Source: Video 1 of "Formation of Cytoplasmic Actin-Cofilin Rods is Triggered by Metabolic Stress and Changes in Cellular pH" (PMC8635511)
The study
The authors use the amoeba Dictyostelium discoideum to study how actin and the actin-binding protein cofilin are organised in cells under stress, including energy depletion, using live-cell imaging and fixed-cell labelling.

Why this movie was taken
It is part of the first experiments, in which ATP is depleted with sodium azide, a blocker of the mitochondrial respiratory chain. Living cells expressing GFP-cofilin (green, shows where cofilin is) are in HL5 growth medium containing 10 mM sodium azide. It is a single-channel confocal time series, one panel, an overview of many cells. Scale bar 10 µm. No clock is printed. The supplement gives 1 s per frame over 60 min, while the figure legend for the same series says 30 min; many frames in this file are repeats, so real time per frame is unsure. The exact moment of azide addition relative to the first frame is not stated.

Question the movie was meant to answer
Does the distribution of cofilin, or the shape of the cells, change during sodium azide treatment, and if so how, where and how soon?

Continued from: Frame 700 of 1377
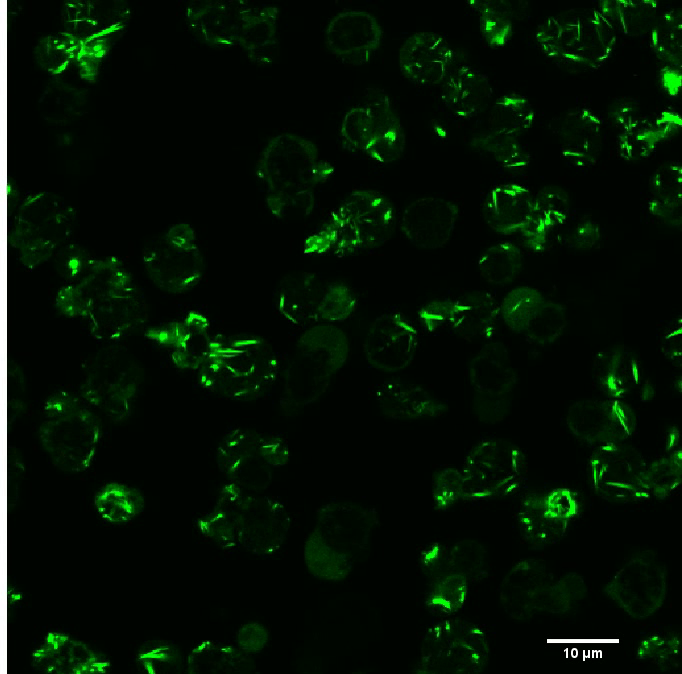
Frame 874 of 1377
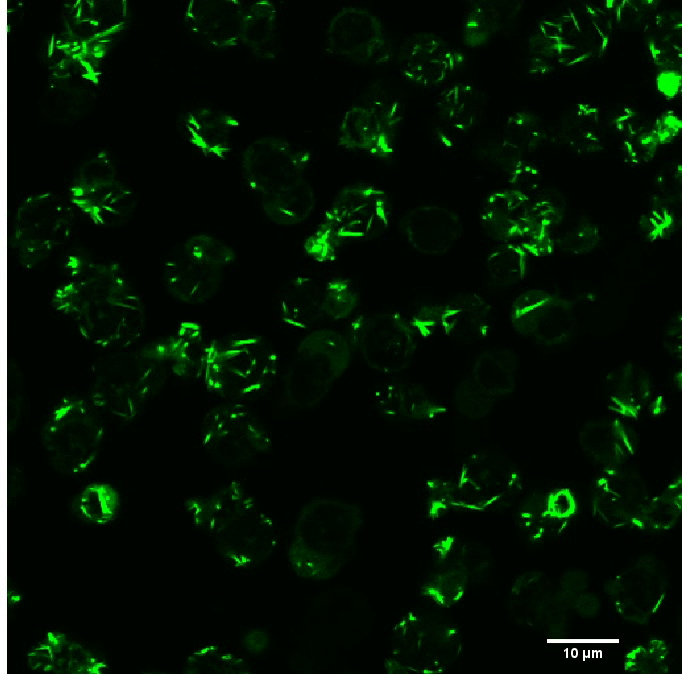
The amoebae still holding cofilin in their cytosol are now drawing it into rods, while earlier responders coarsen theirs. The smooth lower-centre lobe gains a spot by about frame 787 and two or three short bars by frame 874 as its cytosolic signal dims, so it is a slow responder rather than a resistant one. In the right-hand bud, a short rod becomes one long bar spanning the lobe by frame 787 as the lobe dims, consistent with growth from the soluble pool. In the bright cell right of centre, two bars about 4 µm long come to meet at a corner along the cortex by about frame 727 and stay there to frame 862; side-by-side or end-to-end joining of shorter rods could build them. The upper-central cell's bud and the bottom-right cell also gain rods.

The waisted cell's array and the lower-right ring alternate in appearance with focus but recur, so these assemblies persist. Rod-bearing cells enter the left side, probably by drifting or settling, so they are not new conversions. A few dim cells still lack visible rods.

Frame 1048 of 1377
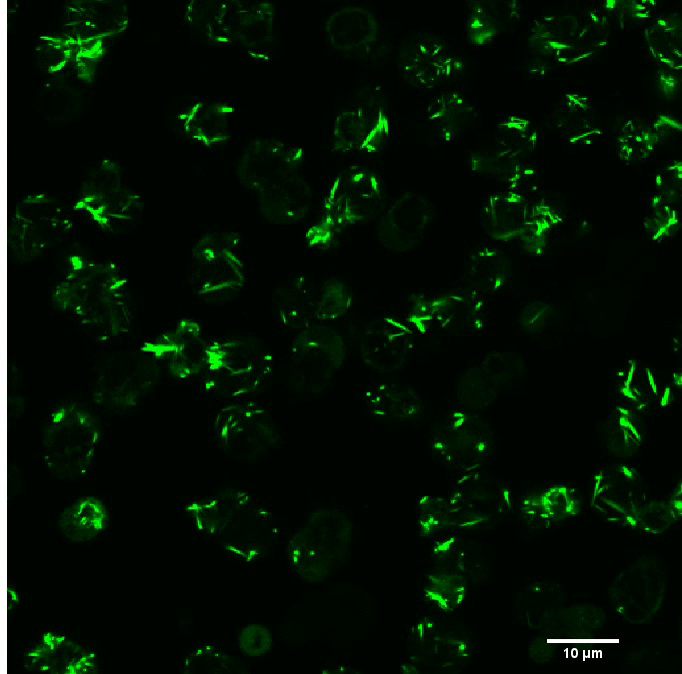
The amoebae have largely finished converting: their cofilin rods now mainly persist, and actin-driven protrusion has not resumed. The optical section shifts between about frames 903 and 961, and many arrays vanish or change shape. When focus returns by frame 990, recognisable assemblies reappear, including the lower-right ring and the small round lower-left cell's thick bar. That recovery argues against dissolution, and the different bars seen in the other plane show that rods run through much of the cell depth.

The two long bars meeting at a corner in the bright cell right of centre show the same thing. Scattered short pieces occupy the cell from frame 874 into the focal excursion, yet the cornered pair is back at frame 991 in the form it had before and is still there at frame 1019. I therefore see persistence here rather than fresh coarsening; such long, stiff bundles may resist membrane curvature.

The right-hand bud's long bar dims and shortens as its cell profile shrinks, favouring movement out of focus over disassembly. A few dim cells still show only diffuse cofilin, so the response remains uneven.

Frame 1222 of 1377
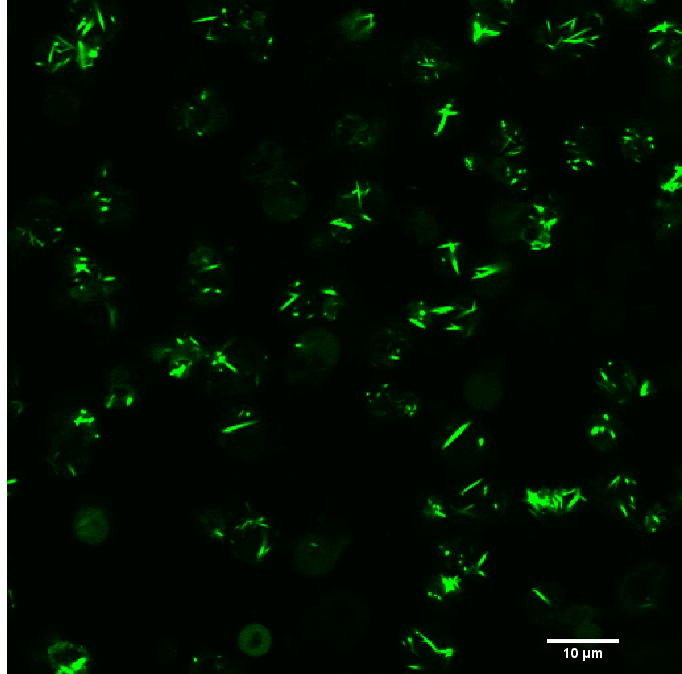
The amoebae's cofilin rods now persist as a three-dimensional network rather than turning over, and I see no clear new round of assembly or any renewed protrusion. The optical section changes again, briefly around frames 1066 to 1087 and more lastingly from about frame 1120. Most arrays present at frame 1048 return at frame 1106, which argues against dissolution. In the later plane many cells have smaller profiles, probably caps near one surface. Several, including a round cell in the lower centre-right, hold one long, straight bar there, consistent with rods lying flat beneath the membrane.

The lower-right ring gives way to a dense tangle of bars by frame 1135, so the ring is better read as one section through a rod cage, possibly around a vacuole.

The hollow-looking dim cell at the top shows bars in this plane, so some cells that seemed rod-free may only have been cut at the wrong depth. The small round bottom cell, with diffuse cofilin around a dark centre, still shows none in any section, so it may be a true non-responder.

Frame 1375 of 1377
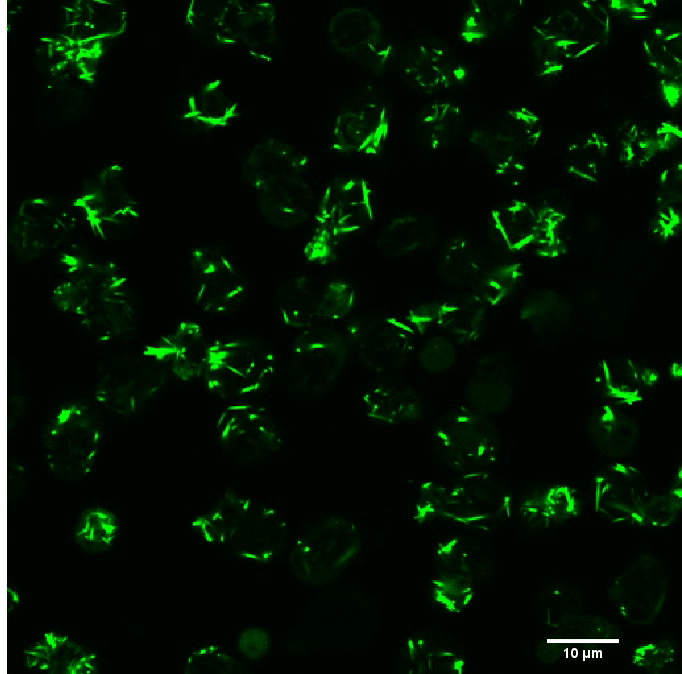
The amoebae end the recording with their cofilin locked into lasting rods and no feeding cups or crawling fronts restored. The arrays barely change to frame 1299; from about frame 1310 the optical section swings back, restoring broader cell profiles, so the smaller ones were caps rather than shrunken cells. In the cell right of centre, two long bars meeting at a corner return at frames 1324 and 1375, matching those at frame 1019, and across the field about two thirds of the rod area near frames 1312 to 1339 overlies rods at frame 1018, against a tenth expected by chance. Such persistence suggests slow disassembly, probably because ATP remains too low to recharge actin monomers. The lower-right tangle again appears as a ring, supporting a rod cage.

The small round lower-left cell, nearly diffuse at frame 1222, shows rods in this plane, so a single section can hide conversion. The small round bottom cell still shows only diffuse cofilin.

Overall, cofilin clusters early and unevenly as fronts fail and cells round or bleb, then rods spread to nearly all cells. The uncertain frame interval and azide timing prevent assigning minutes.

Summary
Dictyostelium amoebae crawl and drink by cycling actin: ATP-actin builds protrusions, and cofilin severs ageing ADP-rich filaments so that monomers can be recharged. Up to about frame 61 the cells still carried cups, rings and forked fronts, with GFP-cofilin mostly cytosolic and enriched in protrusions. The abrupt change at frame 49 was a drop of the optical section to the cells' undersides, followed by dimmer recording; the cells had hardly moved. Smooth lobes appeared from about frame 67, and by frames 86–157 many cells had become round, vacuole-packed bodies with bleb-like buds. Cofilin gathered first in the bright upper-right edge cell, as spots from about frame 58 and bars by frames 73–112, then in other cells as spots from about frame 112, short bars by frame 214, and thicker rods by frames 264–289. The share of signal in bright compact structures rose from about frame 330 and levelled off near frame 820, while cytosolic signal fell, partly through bleaching. Rods then mainly persisted to frame 1375, and feeding did not return. Falling ATP probably lets ADP-actin accumulate and bind cofilin, but this movie shows neither ATP nor actin.

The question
Both change. Cofilin moves from diffuse cytosol and protrusions into rods in bodies, along the cortex and in many buds; irregular feeding cells become rounded and blebbed. Shape change begins around frame 67 and is widespread by frames 112–157, before rods are common, although the brightest cell forms bars during the same period. Compare frames 1, 214, 700 and 1375. How soon is answered only partly. The file holds about 440 distinct images; if they span 30 min, the general rise at frame 330 falls about 7 min after the start and the plateau about 18 min, and twice that for 60 min, while the moment of azide addition is unknown. There is no separate untreated control. The study's companion movies of azide-treated cells show actin antibody overlapping the rods and a bleached gap in a rod still visible after about 2.5 min, which supports stable actin-cofilin bundles. Azide-induced cytoplasmic rods in this species do not bind phalloidin [PMC5225641], so their actin is arranged differently from ordinary filaments.

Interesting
1. Cells convert asynchronously: the upper-right edge cell forms bars by frames 73–112, whereas a smooth lower-centre lobe has none until about frame 787. ATP reserves or cofilin levels may set a threshold. The delay is well supported, its cause unknown. Test with an ATP sensor alongside tagged cofilin in single cells.

2. Cytoplasm separates into vacuole-packed bodies and organelle-free lobes before rods dominate. Residual myosin contraction could drive this; stalled fronts or blebs could contribute. I am confident of the separation, less so of the mechanism. Test with actin and membrane markers, and with myosin II-null cells.

3. A few small, smooth round profiles, notably near the bottom edge, keep diffuse cofilin at frame 1375. They may be cell fragments or detached blebs lacking filaments or nucleation sites, or true non-responders. Confidence is low, since other apparent non-responders revealed rods in another plane. Test with full z-stacks, a nuclear label and an actin marker.

